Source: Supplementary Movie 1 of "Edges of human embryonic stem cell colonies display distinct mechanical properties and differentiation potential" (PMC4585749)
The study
The authors grow H1 human embryonic stem cells as flat adherent colonies and ask how differentiation is organised in space within a colony, and how cell position, mechanical forces and colony size relate to it.

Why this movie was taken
It is the live record of a colony during BMP4-induced (ectoderm) differentiation, used to follow individual cells by eye over time. It is transmitted-light DIC imaging in grey, with no fluorescent marker, so cell identity is not reported by any colour; only cell shape, position, division and colony outline can be judged. By the paper's general methods, cells are on Matrigel in mTeSR1 medium with 0.5 nM BMP4, refreshed daily, in an incubator microscope at 37 °C. Single panel. The printed clock runs from 00:00 to 57:15, read as hours:minutes; with 230 frames this works out at about 15 min per frame. A white scale bar is drawn at lower right; its length is not given. The file's caption gives no further detail.

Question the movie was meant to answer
During differentiation, how do the colony and its cells change in shape and position, and do cells keep their relative places in the colony or rearrange?

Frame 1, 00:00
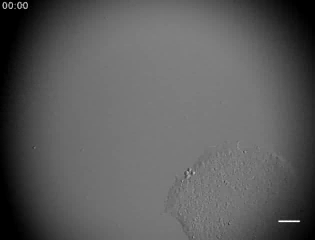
Human embryonic stem cells grow as an epithelial sheet: E-cadherin junctions join neighbouring cells, a contractile actomyosin network links to those junctions, and integrins anchor the sheet to Matrigel. Cells inside are hemmed in on all sides, whereas edge cells have a free border where they can extend lamellipodia and pull on the matrix. BMP4 acts through its receptors to phosphorylate SMAD1/5/8, pushing cells out of pluripotency. In other studies of hESC colonies, cells at the edge often respond most strongly, partly because receptor access and secreted inhibitors differ between edge and centre. The movie therefore probes whether cells hold their edge or interior positions as they differentiate, or mix.

At this point the colony is still compact and cohesive. Its small, tightly packed cells give a fine, even granularity in DIC, and single outlines are hard to resolve. Only part of the colony is in view, bounded by a smooth convex front with a thin, flatter fringe, probably lamellipodia of the edge cells. A clump of rounded cells sits at the margin; they could be dividing, dying or loosely attached. The matrix beyond, including the enlarged area, is essentially cell-free, leaving room to spread. A still frame cannot show fate or movement.

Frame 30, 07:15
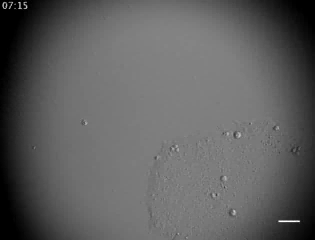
The colony is spreading as a coherent sheet, most likely because edge cells crawl onto free Matrigel and pull attached neighbours behind them while interior cells flatten. Its front advances by about one scale-bar length, and further along the lower left flank, where the concave border straightens. From 03:30 the sheet's own fine texture also moves outward, at about 0.12 scale-bar lengths per hour near the edge and 0.08 farther in, so cells behind the border move too. A speck on the bare substrate stays fixed, so this is not stage drift. The coarse granularity softens, as expected if cells become thinner; proliferation may add area, but divisions are not resolved here.

Conspicuous round cells appear at the margin and inside from about 02:30. Several persist for over two hours, longer than a typical mitosis, so they are probably extruded, dying or loosely attached. The original marginal clump also lasts all seven hours, making division an unlikely explanation. It loosens but rides outward with the edge, and the interior round cells roughly keep their arrangement, hinting at little mixing. An isolated round cell on the bare matrix from 06:30 covers about four scale-bar lengths in 45 minutes, always the same way. It is drifting unattached in the medium rather than settling or crawling.

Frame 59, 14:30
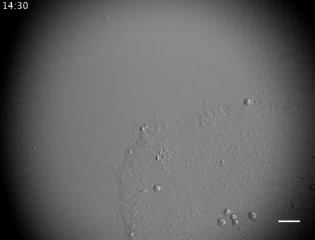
The colony keeps spreading as one attached sheet, and the expansion quickens after about 11:00, probably as edge cells pull harder on free Matrigel and their neighbours thin. The left flank gains roughly one and a half scale-bar lengths, and the sheet's texture grows smoother. The sheet's fine texture moves outward at about 0.1 scale-bar lengths per hour near the edge but hardly at all deep inside, so its area stretches by about 6 to 7% per hour. That is faster than proliferation alone would give if cells divide about once a day, so thinning very likely contributes. The stretching is smooth and graded, with no sign of one region sliding past another, although single neighbours could still exchange places.

Round cells gather deeper in the colony from 10:45, reaching at least five. At least one arrives by sliding: a large bright cell crosses more than two scale-bar lengths between 11:00 and 12:15 to join them. Accumulation of loose cells therefore explains much of the group, whatever their origin. Behind the edge, a vesicle-like cluster becomes distinct by about 12:15; it may be a fragmenting cell, but vacuolation would look similar. The isolated round cell on bare matrix keeps drifting and leaves the view after 08:00, so it never attached.

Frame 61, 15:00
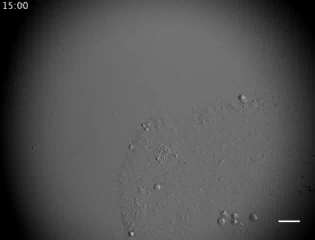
The colony shows little change over these 30 minutes, and the sheet stays intact. At its recent pace the front should gain only about a tenth of a scale-bar length, so a small advance at the upper left and none elsewhere do not show a real pause. Edge protrusions probably extend and retract, and gains emerge only over hours. The dimming is illumination, not a change in the cells.

A round cell on the upper margin slides about a third of a scale-bar length along the border, away from a small particle that barely moves. At least this one is probably loosely attached, so single round bodies are weaker markers of sheet stretching than the sheet's own texture. The five deeper round cells shift only slightly and stay grouped. The vesicle-like cluster persists without a clear outcome. At the lower left margin, an irregular body looks elongated at 14:45, then compact and round, compatible with rounding for mitosis, blebbing or detachment; no division is visible.

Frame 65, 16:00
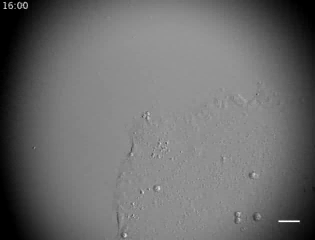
The colony keeps spreading, with edge cells remodelling their border unevenly. The upper left corner fills out and the marginal clump rides about half a scale-bar length outward. The upper margin becomes more folded, with a small projection ahead of it, suggesting active lamellipodial ruffling. Along the left flank, sharp dark ridges appear from about 15:30 and strengthen by 16:00. They could be lifted or folded lamellipodia, or a border under actomyosin tension; DIC cannot separate these.

The deeper group of round cells breaks up: two move away toward the lower edge of view and are gone by 16:00, while three barely shift. The upper-margin round cell vanishes by 15:15 as a similar one appears inside, possibly the same cell carried across the sheet. That one then jumps almost a scale-bar length by 16:00. All these moves run the same way as the cell that drifted over bare matrix, which suits passive transport by gravity on a slight tilt or by flow. These are probably loose cells on top, so their grouping is poor evidence about mixing within the epithelium. The vesicle-like cluster loosens slightly, its outcome still unclear.

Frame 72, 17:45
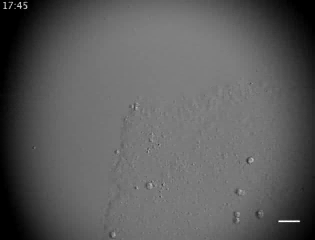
The colony keeps spreading as a joined sheet, with its border moving faster than the cells behind it. The marginal clump and left flank advance about half to two-thirds of a scale-bar length; the vesicle-like cluster follows by about half, and a round cell further in by about a third. Their order is kept, which again suggests graded stretching, probably from edge traction passed through cell-cell junctions. The deepest round cells barely move, but some lie loose: one disappears by 17:00 as another appears about a scale-bar length away, and an extra one arrives by 17:45.

The edge keeps remodelling. The dark ridges on the left flank fade and re-form at different places, then soften by 17:45, favouring transient lamellipodial folding over a stable actomyosin cable. The upper border evens out as it advances.

The vesicle-like cluster thins and scatters, while a second becomes clear beside the inner round cell by 17:00. Fragmenting cells or vacuolation remain possible. No division is resolved.

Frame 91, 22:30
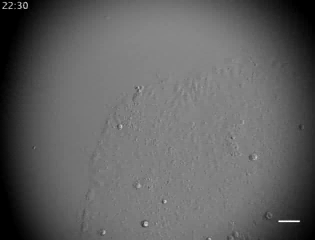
The sheet keeps spreading at a fairly even pace without breaking up, consistent with edge cells pulling on fresh Matrigel. Much of the border gains about one scale-bar length, and the angular upper left corner rounds into a convex shoulder. Near the upper margin, relief coarsens into ridges pointing toward the free edge, possibly cells elongating along the pull, though DIC shading favours some orientations.

The sheet's fine texture moves outward at about 0.13 scale-bar lengths per hour near the edge and close to zero deep inside, an area stretch near 6% per hour. The inner round cell follows the left flank by only about half a scale-bar length, as expected for a body carried on this graded stretch, and one near the lower left margin is left further behind the front. Dark ridges still form, shift and fade, supporting transient folding.

A vesicle-like cluster appears inside the colony by 18:30 and has dispersed by 22:30, when another lies near the right-hand round cell. Such turnover suits fragmenting cells better than stable vacuoles, but death is unproven. Round cells come and go, so they cannot establish whether attached neighbours exchange places.

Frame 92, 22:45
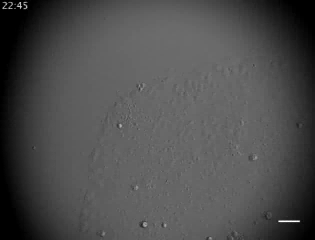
The sheet stays joined and makes little net advance in 15 minutes. The left border creeps outward slightly, and the marginal clump moves only about a tenth of a scale-bar length, so spreading still emerges over hours.

Near the upper margin, the ridges look shorter and rounder as the illumination dims by about a fifth, but their contrast relative to the background is unchanged. No change in edge-cell shape can be inferred, and elongation along the pull remains a possible reading.

One small round cell in the lower colony appears about a scale-bar length closer to the lower edge of view, while the larger one nearby barely moves. If it is the same cell, it is probably loose on top, because an attached epithelial cell would be unlikely to pass its neighbours that fast. The vesicle-like cluster near the right-hand round cell thins, but its cause stays unclear.

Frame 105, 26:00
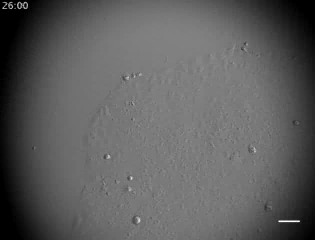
The colony keeps spreading as a joined sheet, probably because edge cells gain new grip on Matrigel while neighbours behind them stretch. The upper border and marginal clump advance by about two-thirds to one scale-bar length, the left flank by roughly half, and the lower left less. The sheet's area stretch falls to about 3 to 4% per hour, roughly half of its earlier rate, although the edge still moves faster than the interior.

The marginal clump gains a new body rather than being pulled apart: a round body drifts over bare matrix at 25:00, lies just outside the clump at 25:15 and sits in a short row with it by 25:30. The inner round cell keeps riding outward by about half a scale-bar length. A different round cell, first seen at 22:30 near the left flank, stays until 24:15, then slides nearly three lengths against the direction of spreading by 25:00 and stops beside another body. Two behaviours therefore coexist, with bodies that rest on the sheet carried outward and bodies that come free drifting passively.

The ridges near the upper margin persist, their contrast varying only modestly. The upper left vesicle-like cluster scatters, another gathers along the left flank by 25:30, and small bodies collect at the upper right margin from 25:00. Cell fragmentation is plausible but unproven.

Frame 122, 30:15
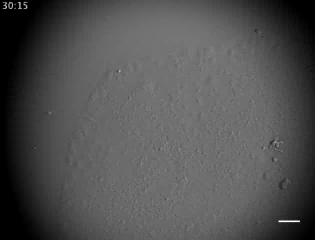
The attached epithelium stays joined while most of its loosely held round cells are shed at once. All are present at 28:15 and gone at 28:30: the left-flank cell, the lower ones and the right-hand one disappear, the marginal clump shrinks to one small body, and a body that had just drifted over bare matrix to the left flank goes too. Loss within one 15-minute interval suits a washout during the daily medium change better than each cell dying or reattaching separately, though no exchange is seen. It shows that these bodies lay loosely on top. Some had been carried outward for hours by the surface beneath them, so their slow rides report sheet movement but not whether neighbours were kept.

The left flank creeps outward until 28:00, shows a sharp notch at 28:45, then advances about a third to half a scale-bar length by 29:30 as the notch fills. Disturbed edge cells are probably re-extending lamellipodia, perhaps helped by fresh medium. The upper border gains less. An irregular cluster on the right, present since 27:30, survives, so it is held more firmly; it may be fragmenting cells. Mixing within the sheet remains unresolved at the level of single cells.

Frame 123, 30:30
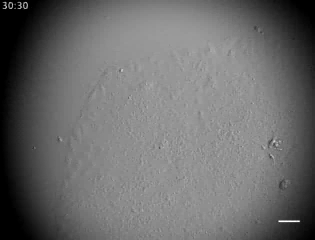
The colony stays joined and makes no clear net advance in these 15 minutes, but its edge cells change their surface relief. Along the upper left flank, rounded bumps give way to a narrow, nearly continuous dark ridge at almost the same border position, while short oblique ridges return near the upper margin. Edge cells are probably folding lamellipodia or briefly tightening actomyosin at the border. Brighter illumination or a focus change could also sharpen this relief, so a stable contractile cable cannot be inferred.

A small body on bare matrix disappears as a similar one appears over a scale-bar length away, just outside the left flank, while a nearby speck stays fixed. If it is the same body, it is drifting unattached rather than crawling.

On the right, the irregular cluster holds its place, a small round body beneath it now looks elongated, and a faint round one is lost. Reattachment, fragmentation or simple turning could explain this. Mixing among attached cells remains unresolved.

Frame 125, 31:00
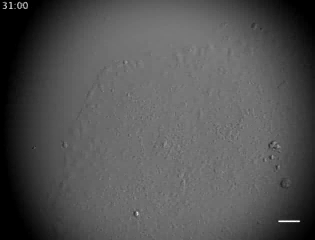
The colony edges outward again, with the upper left corner gaining most. The border there fills into a smoother arc, probably as edge cells extend lamellipodia between their leading neighbours. The one body left of the marginal clump moves steadily outward by about 0.4 scale-bar length, while the left flank gains less. The dark ridge on this flank persists for 30 minutes and now bends around the corner. That fits border tension better than the previous view did, but a lamellipodial fold or the lower illumination remains possible.

The drifting body outside the left flank shifts about a third of a scale-bar length by 30:45, then settles against the border, suggesting passive capture. A round cell appears in the lower colony at 30:45 and holds its place, so it may have landed from the medium or rounded in place.

Below the irregular cluster, the elongated body is replaced by separate small round ones. Their small size favours fragmentation over division, though division is not excluded. Mixing within the sheet stays unresolved.

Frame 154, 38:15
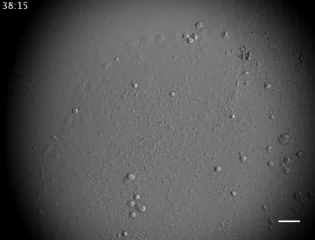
The sheet keeps spreading without breaking up, while round bodies steadily build up on its cells. The left and upper borders advance about 0.7 to one scale-bar length, rounding the former corner into a broad arc, and the area stretch is down to about 3% per hour. The small marginal body and the one captured on the left flank ride outward by about half to two-thirds. The flank's dark ridge breaks up by 32:15, returns by 33:45 farther down the flank and softens again by 35:45, so sustained border tension is unlikely and transient lamellipodial folding fits better.

Much of the build-up arrives by drifting. A large clump enters by 35:45 to 36:00 past the upper margin, crosses about six scale-bar lengths of the colony by 36:45 and stops beside the lower group, which had begun with one cell and a companion at 31:45. Bodies also come in over bare matrix and lodge on the upper margin, as at 32:15 to 32:45 and 35:15 to 36:00. Scattered cells appear abruptly between 35:45 and 37:00, probably delivered in the same way. Local extrusion or death may add to these groups, but their growth cannot be read as death in place. Division is not clearly seen, and persistence for hours argues against simple mitotic rounding. Mixing among attached cells remains unresolved.

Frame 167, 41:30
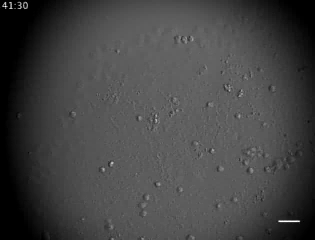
The colony is shedding or collecting more material while its attached sheet stays joined. Round bodies increase through the interior, and vesicle-like clusters form in new places: beside an inner round cell by 40:00, then in the upper left interior by 41:30. Cell fragmentation with local extrusion is the likeliest source, but bodies also settle from the medium or drift across the sheet, so a rising death rate cannot be read from the count.

Spreading is slower. The small marginal body moves steadily outward by about a third of a scale-bar length. The round body on the left flank moves out by about half by 39:15, then slips back almost as far, so it is loose rather than proof of border retraction. The flank's sharp ridge fades into broad, low bumps, probably flatter edge cells or lower focus.

The irregular right-hand cluster, which I judged more firmly held at 30:15, breaks up or moves by 40:00, so that hold was temporary. Neither division nor mixing among attached cells is resolved.

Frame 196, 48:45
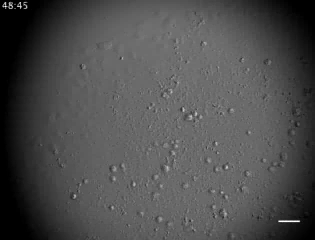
The colony border still creeps outward while the sheet behind it has almost stopped stretching. Low folds at the left and upper margins lie about 0.7 to 0.9 scale-bar lengths farther out by 48:45, roughly half the earlier pace. The interior surface shows less than 1% area stretch per hour, although debris lying on top could hide some of it. Edge cells are therefore probably flattening and extending ahead of an interior whose cohesion and contractility hold it in place.

The small marginal body moves about a third of a scale-bar length inward by about 45:00, then stays, and the trio on the upper margin also goes inward by nearly one length by 47:30. Because the border advances meanwhile, these are loose bodies slipping back over the rim rather than retraction of the sheet.

Shed material keeps building up, with more round bodies in the lower colony and more fine granules inside. The upper-left vesicle-like cluster tightens until 45:00, then scatters, while others form near the lower left and upper margin. Cell fragmentation is likely, but drifting arrivals would add to it. A body outside the upper left border at 45:00 reaches the edge by 46:15 and stays, suggesting passive capture. Mixing among attached cells remains unresolved.

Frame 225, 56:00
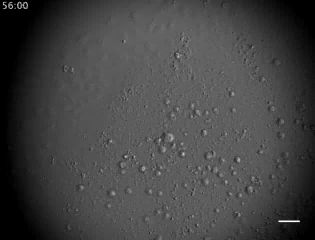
The attached sheet stays joined and its border keeps creeping outward, while the loose material over its interior is rearranged. Low folds at the left and upper left lie about one scale-bar length farther out by 56:00. The granular interior barely moves and shows almost no area stretch, so the smooth rim between them widens, as if edge cells flatten and advance ahead of a stationary centre. A small marginal body moves outward by about three-quarters of a scale-bar length, mostly between 50:15 and 53:45, in step with that advance.

A bright round body, roughly twice as wide as most others, appears in the central colony between 50:00 and 50:15, already full-sized and slightly elongated. It persists to 56:00 while its relief weakens and smaller bodies gather beside it. Its sudden arrival suits a clump that drifted in better than a cell swelling in place, and such persistence disfavours mitosis. Farther down, a chain of round bodies disperses by 54:45, and new vesicle-like clusters appear on the upper right and left interior by 56:00, consistent with continuing fragmentation.

No mass shedding recurs around 52:00, so the medium-change explanation for the loss at 28:15 to 28:30 remains untested rather than confirmed. Mixing among attached cells is still unresolved.

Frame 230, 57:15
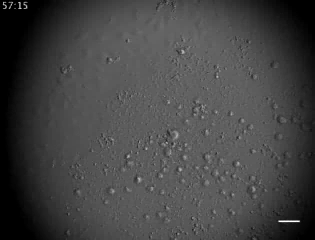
The attached sheet ends the record joined, with no clear advance or retraction over these 75 minutes, too short to reveal its slow late creep, while cells or debris on top keep breaking up and shifting. In the central colony, a small group of round bodies holds its place until 57:00, then gives way to a tight vesicle-like cluster by 57:15. A dying cell blebbing into fragments fits this speed and place, though arriving debris could look similar. The large round body nearby persists with crescent-like relief, more consistent with a clump resting on the sheet or a swollen dying cell than with mitosis.

At the upper left, a body appears by 57:00, and a similar one lies over one scale-bar length further inward 15 minutes later; if it is the same, it is drifting rather than crawling.

Overall, the movie supports cohesive spreading that slows without stopping. In the first 38 hours the sheet's texture moves outward in a smooth, graded way, so regions keep their order from edge to centre. Because attached cell outlines never resolve, it shows neither kept neighbours nor exchanges between single cells, and without markers, differentiation itself cannot be read.

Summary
The hESC colony behaves as a cohesive epithelium. Edge cells probably crawl onto free Matrigel with lamellipodia and pull neighbours through cell-cell junctions. At 00:00 the colony is compact, with tightly packed cells and a thin fringe. By 38:15 its left and upper borders have advanced roughly six to seven scale-bar lengths, while a speck on the matrix stays fixed. The sheet's own fine texture flows outward, fastest near the edge. Its area stretches by about 6% per hour from 07:15 to 22:30, about 3% until 38:15 and under 1% afterwards. The early rate exceeds growth by cells dividing about once a day, so thinning very likely contributes. The border does not stop: it creeps on at roughly half its earlier pace to the end, widening a smooth rim. Folds along it form and fade within hours, suggesting active lamellipodia rather than a lasting actomyosin cable.

Round bodies vanish together between 28:15 and 28:30, probably a medium-change washout, then build up again. Many arrive by drifting across matrix or sheet at one to three scale-bar lengths per 15 minutes, mostly the same way, which suits tilt or flow. Vesicle-like clusters that form and scatter suggest that some cells also fragment.

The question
The movie answers this partly. Colony change is clear: 00:00, 16:00, 26:00 and 38:15 show a compact colony becoming a broad, flattened sheet that advances without visible breakup. On the tissue scale, regions about one and a half scale-bar lengths wide move outward in a smooth gradient during the first 38 hours, so edge stays ahead of interior and no region is seen sliding past another. Whether single cells keep their neighbours is not answered, because outlines do not resolve. The round bodies lie loosely on top: some are carried outward for hours, others slide, disappear or arrive, so they say nothing about exchanges within the sheet. Without a fate marker, I cannot link any position to differentiation. In other hPSC colonies given BMP4, pSMAD1 becomes highest at the periphery (PMC5769627), so a sheet that keeps edge and interior in order could preserve such a pattern; that link is a guess here.

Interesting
First, a smooth rim surrounds a granular interior and widens from nearly two to about three scale-bar lengths between 38:15 and 57:15, because the border advances while the granular zone stays put. Rim cells may be flatter, perhaps in a different state. The pattern is moderately certain, its meaning uncertain, because dim light and debris affect texture. Height imaging plus pSMAD1 and lineage-marker staining would test it.

Second, round bodies lie mainly over the interior at 57:15. Central crowding could drive extrusion or death there, but arriving bodies such as the clump at 36:00 show that delivery also contributes. I am fairly sure of the pattern, much less of its cause. A live caspase reporter, membrane-labelled cells and controlled washes would separate these.

Third, stretching of the interior fades before the border stops advancing. Cohesion or contractility may rise inside while edge traction continues, or debris may mask late stretch. Confidence is moderate for the slowing and low for its cause. Traction-force microscopy, wider fields, and myosin or ROCK inhibition with matched no-BMP4 colonies would test it.

